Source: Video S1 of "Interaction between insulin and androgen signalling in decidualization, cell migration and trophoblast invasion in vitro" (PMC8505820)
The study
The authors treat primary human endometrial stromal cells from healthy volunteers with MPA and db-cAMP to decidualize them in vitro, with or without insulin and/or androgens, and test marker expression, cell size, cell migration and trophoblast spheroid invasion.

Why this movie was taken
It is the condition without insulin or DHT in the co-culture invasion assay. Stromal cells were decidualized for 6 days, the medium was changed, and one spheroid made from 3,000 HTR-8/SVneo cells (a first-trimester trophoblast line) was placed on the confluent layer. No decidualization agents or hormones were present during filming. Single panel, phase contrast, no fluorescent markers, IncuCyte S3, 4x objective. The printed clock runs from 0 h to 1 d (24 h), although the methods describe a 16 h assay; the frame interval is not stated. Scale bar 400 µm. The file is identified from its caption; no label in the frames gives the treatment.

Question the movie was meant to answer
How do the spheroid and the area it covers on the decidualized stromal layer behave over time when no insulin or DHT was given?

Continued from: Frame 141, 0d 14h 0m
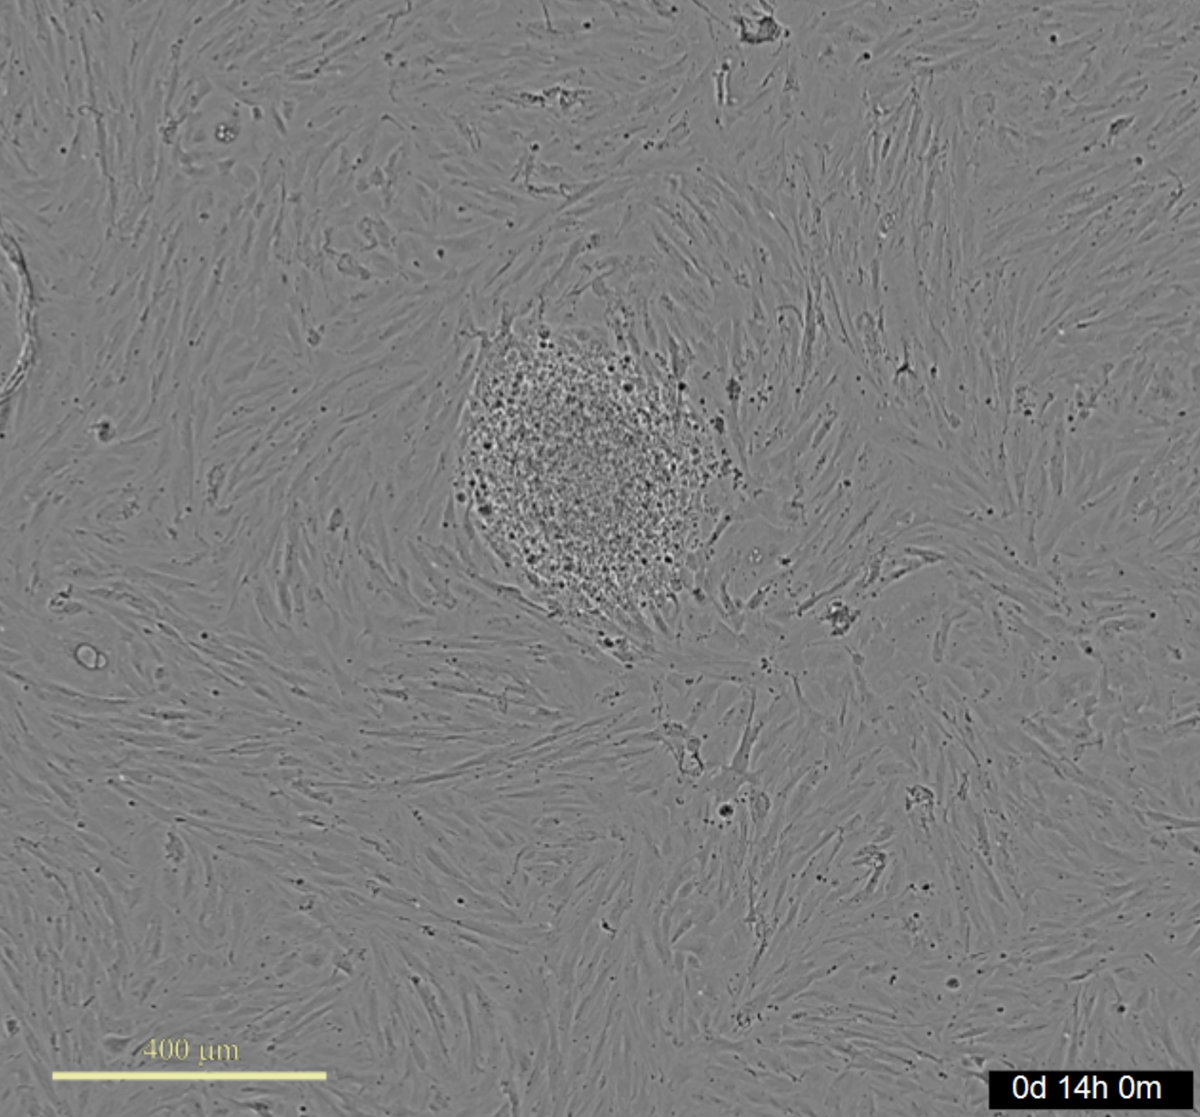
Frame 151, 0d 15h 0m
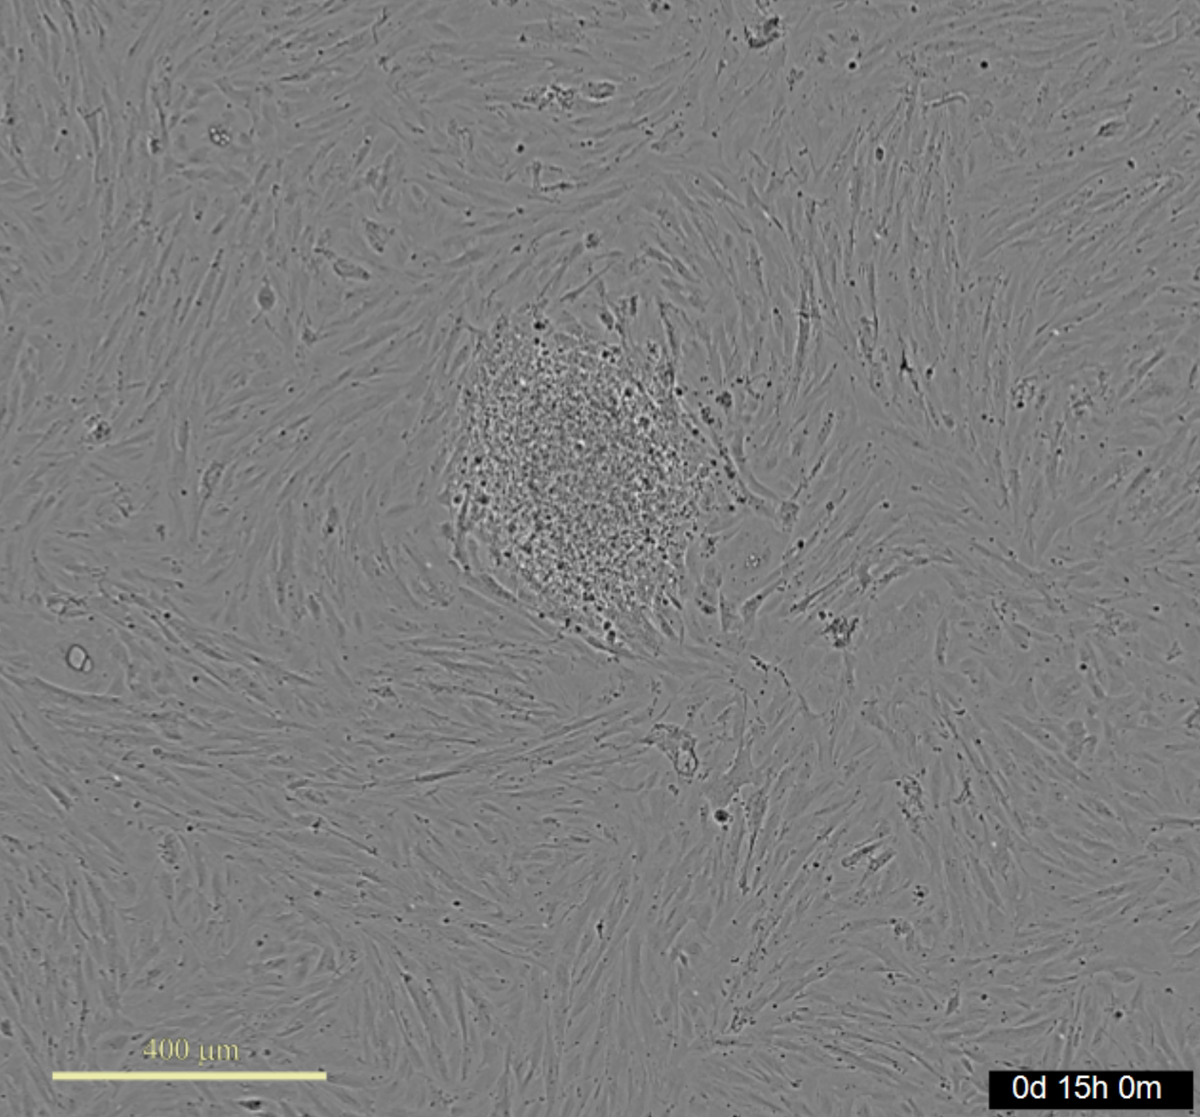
The trophoblast mound is probably still collapsing internally, and this changes more in the hour than its outline does. The difference between a fine, dense centre and a coarser edge has largely disappeared, which fits core cells having sunk and spread to roughly the same height as the fringe. The dark, separate grains are also less distinct, so a small focus change may contribute. The two ends and the left edge each gained about 10 µm, leaving a patch about 400 µm wide and 480-490 µm long. Each step is near measurement error, but the mass is now clearly elongated.

Cells beside the mound are more active. Along the right flank, a long, slender cell or chain of cells now runs beside the margin and ends about 100 µm out on the stroma. Its alignment favours stromal cells rearranging around the mound, though a trophoblast extending outward is possible. A tapered cell is again visible on the lower-left margin, while the upper-left projection is no longer distinct, so that protrusion was probably short-lived. The stroma remains continuous, with no clearing.

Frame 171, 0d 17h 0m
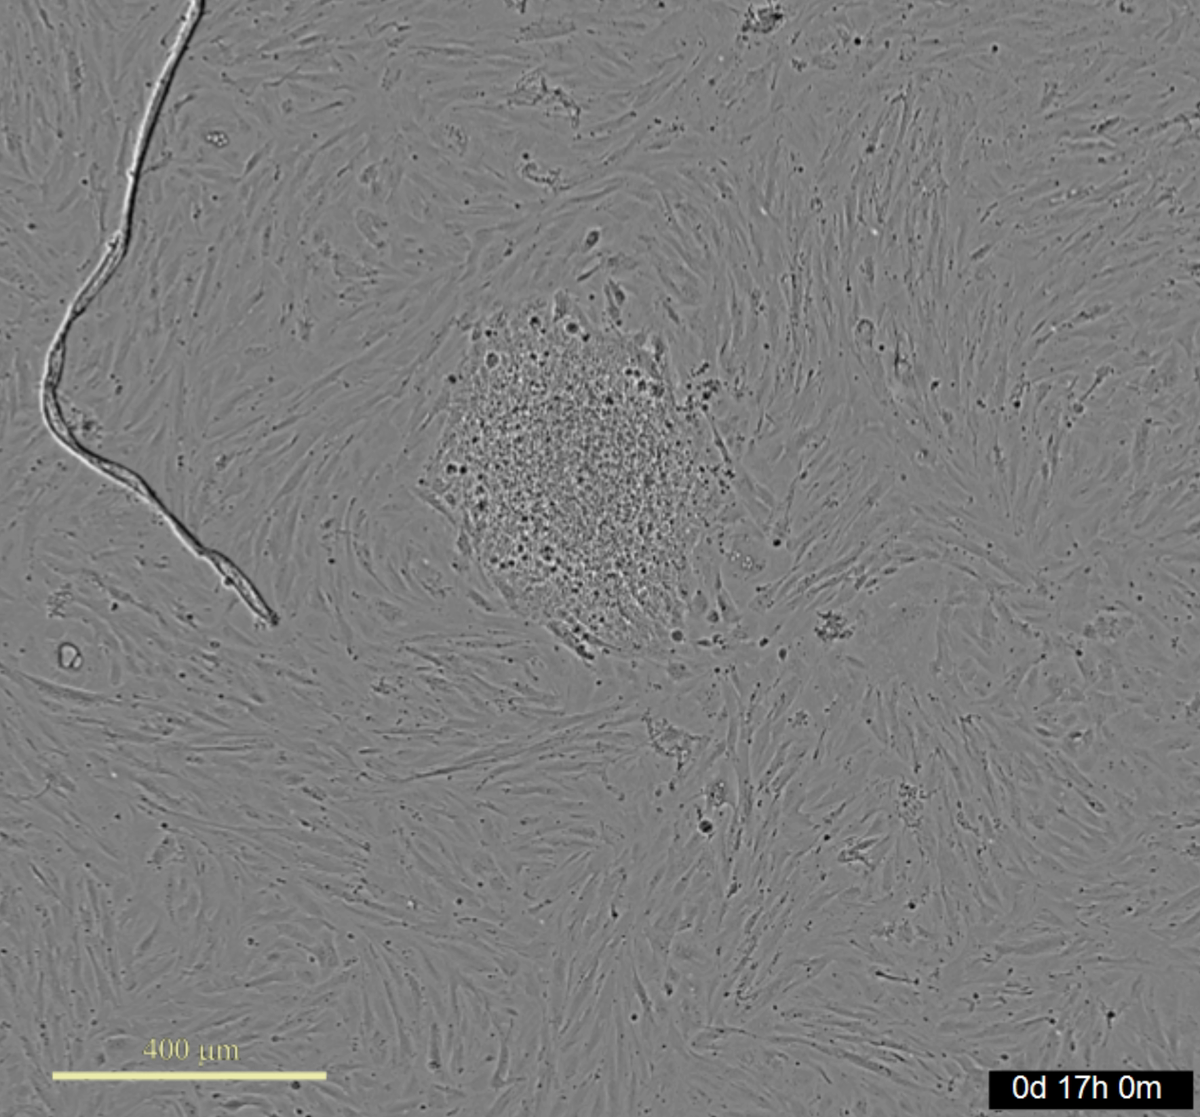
The trophoblast mound is probably still thinning, with a small new advance on its left flank. Over these two hours that margin replaced its blunt edge with a pointed, sheet-like extension reaching roughly 20 µm further onto the stroma after allowing for a small field shift. This is probably a group of edge cells extending actin-driven protrusions, since no single cell clearly leaves. The footprint is now about 400–410 µm wide, so the gain is modest and local.

Inside the mound, the granular texture has softened, consistent with a lower cell layer, while larger rounded bodies stand out near the margin. They may be cells that are poorly attached, dividing or dying; focus could make them more visible.

The long chain on the right flank has broken into shorter, separate pieces, which weakens the idea of one trophoblast extending outward. A large fibre drifted in while the mound held its place, so adhesion is probably firm. The stroma opens no clearing.

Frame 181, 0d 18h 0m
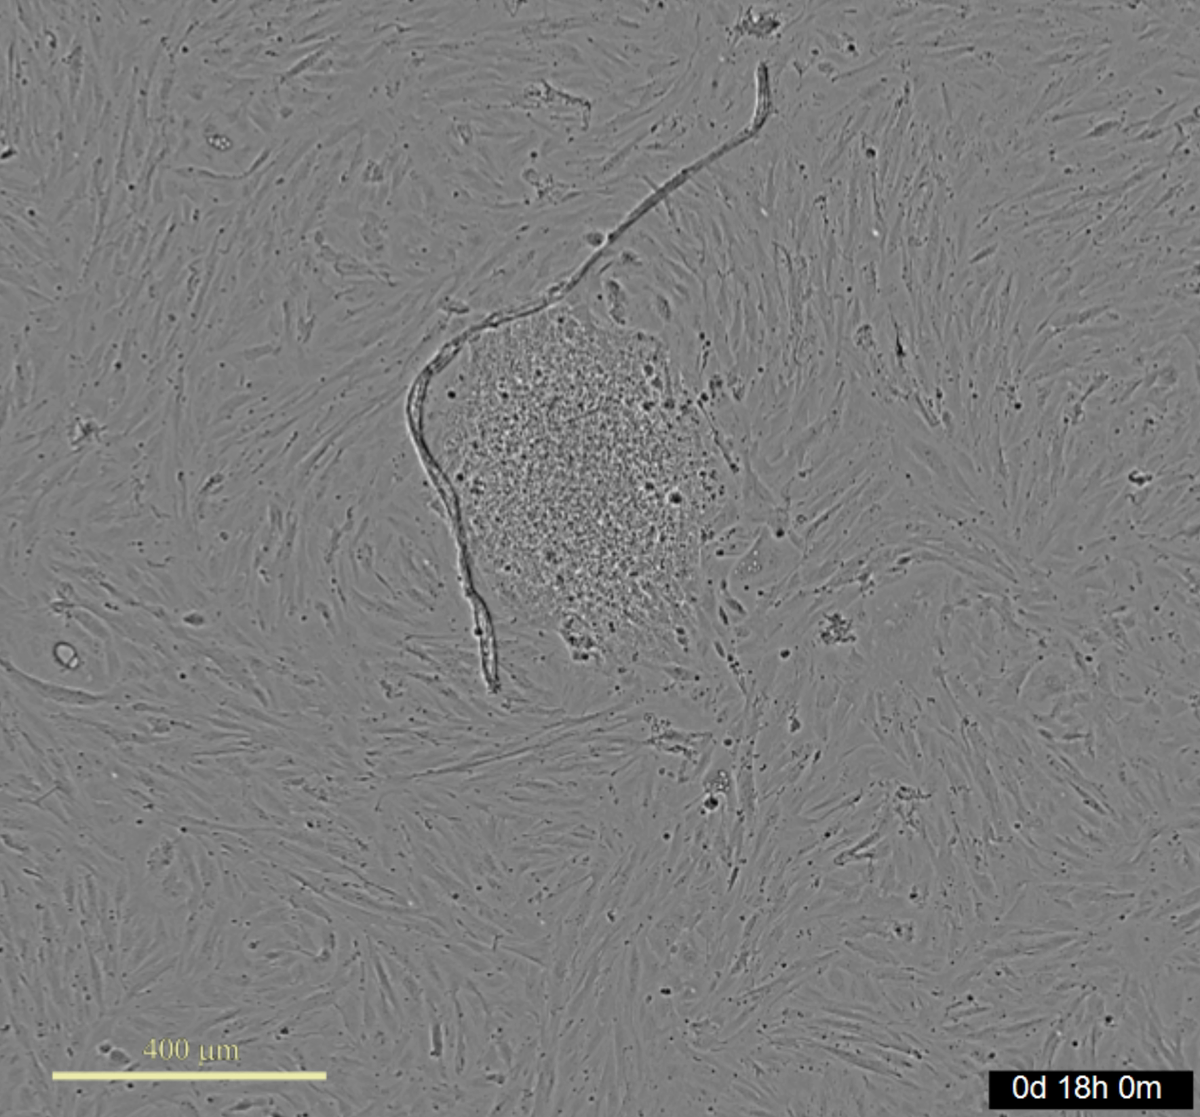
The trophoblast mound remains firmly anchored but gains no measurable ground this hour. A large loose fibre swept roughly 300-500 µm and came to rest along its left flank, yet the mound kept its place among the stromal landmarks and did not visibly deform, although how hard the fibre pressed is unknown. The fibre hides much of the left margin, so the small advance reported there can be neither confirmed nor followed.

Many of the larger rounded bodies near the margin are no longer distinct. Poorly attached or dying cells may have washed off, or rounded cells may have flattened again; a slight focus change could also hide them. Elongated shapes at the lower edge have given way to a compact clump, so those cells may have pulled in or gathered debris.

Just off the right flank, the outline of a large, flat cell with granules at its centre has become more angular. The same cell has lain there since before the spheroid arrived, so it is stromal, and it is probably changing shape beside the mound rather than newly spreading. The visible stroma stays continuous, with no clearing.

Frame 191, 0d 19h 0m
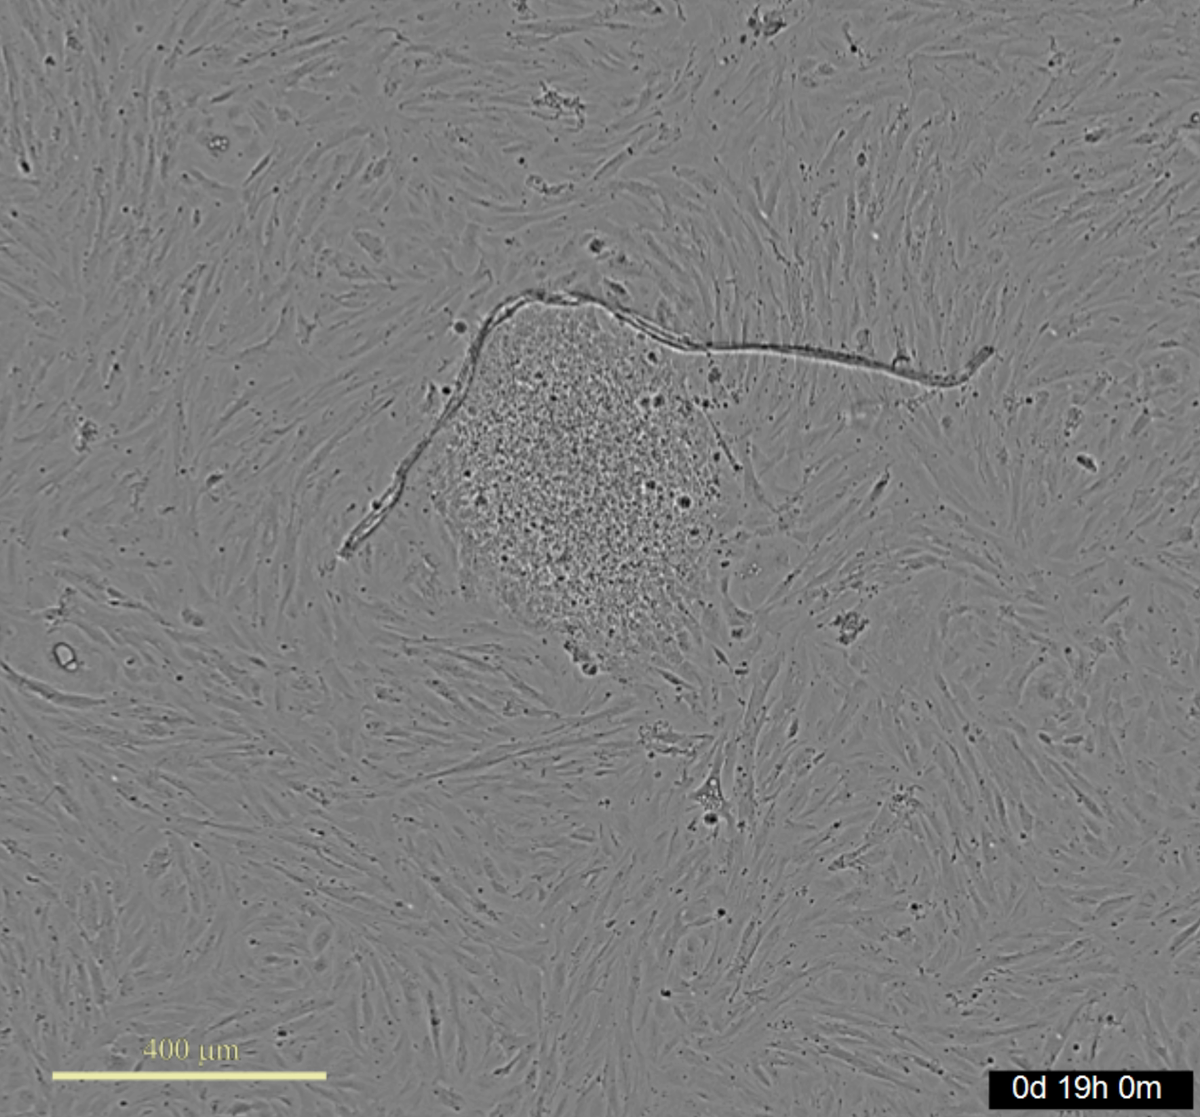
The trophoblast mound remains firmly anchored, and its left flank has probably kept the small gain made earlier. With the fibre now off most of that flank, a thin, pointed edge of textured cells is visible about 25 µm beyond the line where the fibre lay. This supports the 17 h advance, though I cannot tell whether any was added this hour. The footprint is still about 410 µm wide and the right margin has not advanced.

The fibre now curves closely around the upper edge. The mound kept its place while the fibre swung, so it may still be tall and cohesive enough to catch it. The compact clump at the lower edge moved outward and shrank, which favours loose debris or shed cells over outgrowth.

The large, flat stromal cell off the right flank hardly moved, so the layer is holding its place beside the mound. Farther below, another granular body became angular and branched, perhaps a cell spreading. The stroma stays continuous.

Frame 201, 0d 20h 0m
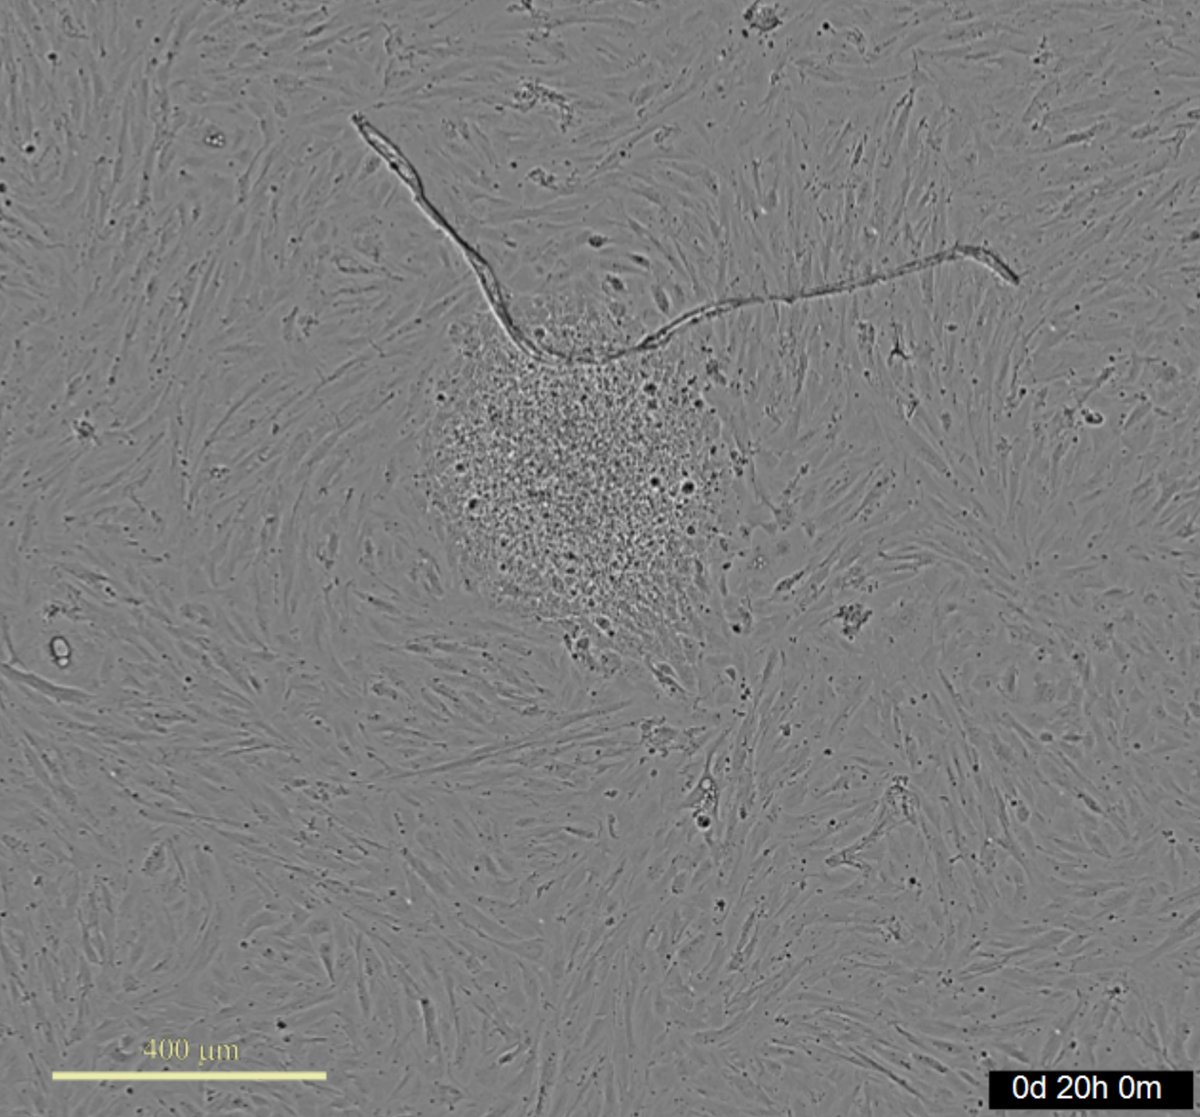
The trophoblast mound stays firmly anchored and is still thinning and creeping outward at its rim. The loose fibre swept from around the upper edge to a line roughly 90 µm inside it, apparently over the mound, without displacing it. This weakens my earlier idea that the mound was tall enough to catch the fibre, since at least its upper rim now looks low; the fibre could also have floated above it.

The uncovered upper rim is a finely textured, thin band close to where the fibre lay. On the upper-left flank, sparse cells reach perhaps 20-25 µm beyond that old line. They may be spreading by actin-driven protrusion, or may previously have been hidden or too faint to see. The footprint is about 420 µm wide, barely larger than before.

The straight thin strand by the right flank has gone, so it was probably debris. Farther below, the branched body has narrowed, weakening the case that it was spreading. The stroma remains continuous, with no clearing.

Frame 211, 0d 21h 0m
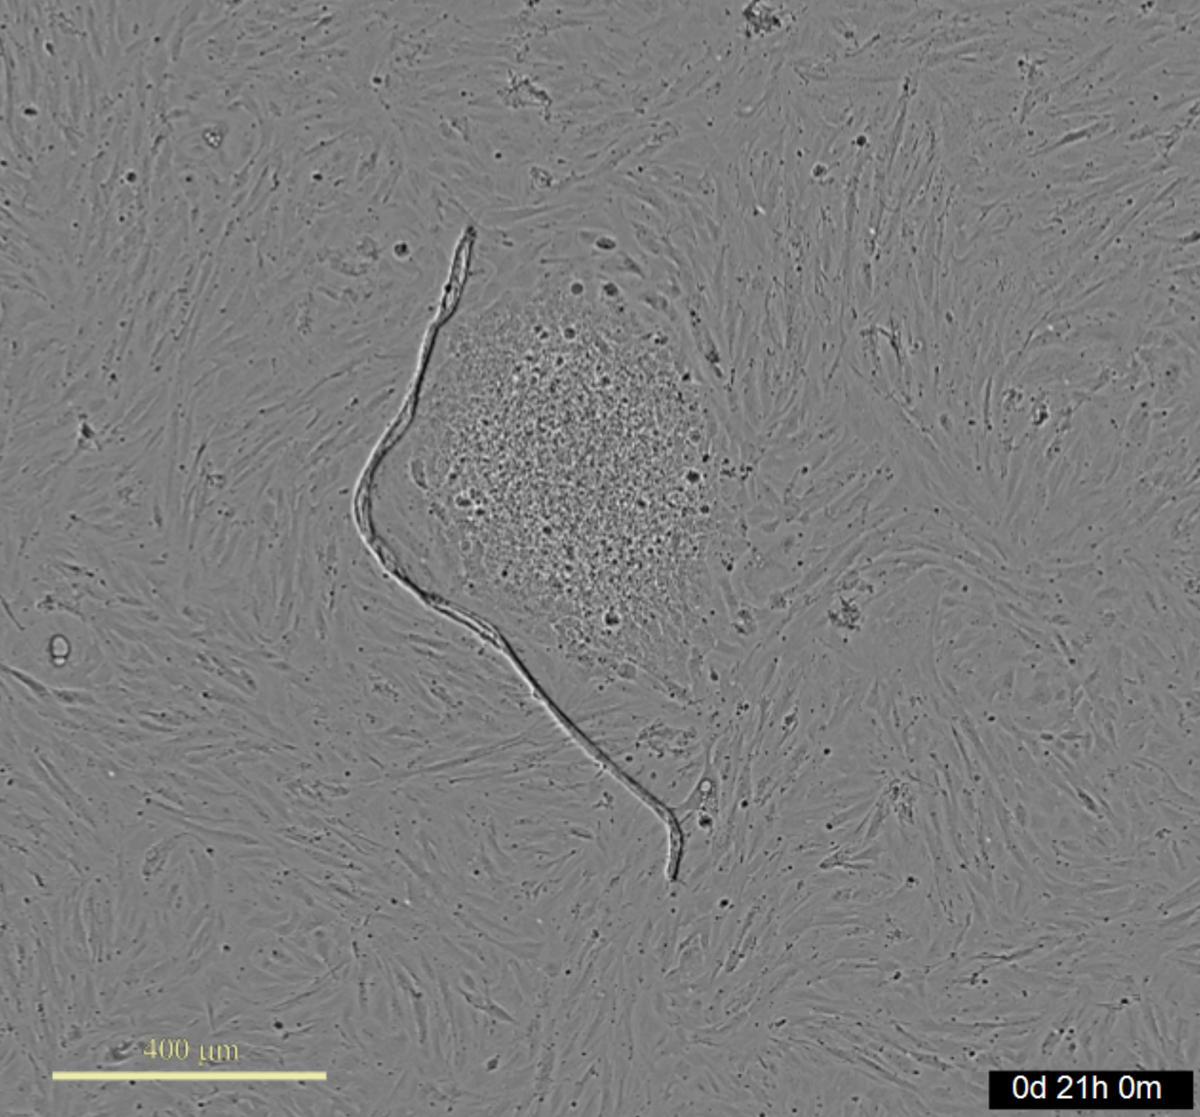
The trophoblast mound remains anchored and now looks like a dense centre bordered by a thin, continuous skirt of cells. The loose fibre swung from above its upper part to beyond its left flank, yet the mound kept its place among stromal landmarks and shows no tear or drag mark where the fibre lay. The uncovered upper rim forms an unbroken, finely textured arc, including at the upper-left. This supports the earlier reading that spread cells occupy that flank, probably held by integrin contacts, but the fibre previously hid part of the rim, so it is not proof of new advance. The footprint is still about 420–430 µm wide.

At the lower edge, the distinct clumps have largely gone, so they were probably loose or shed material, or cells that have flattened; the faintly streaked fringe persists. The branched shape off the right flank has also vanished, favouring debris over an escaping trophoblast. A crescent-shaped body now lies just outside the left margin, its origin uncertain. The stroma remains confluent, without visible retreat.

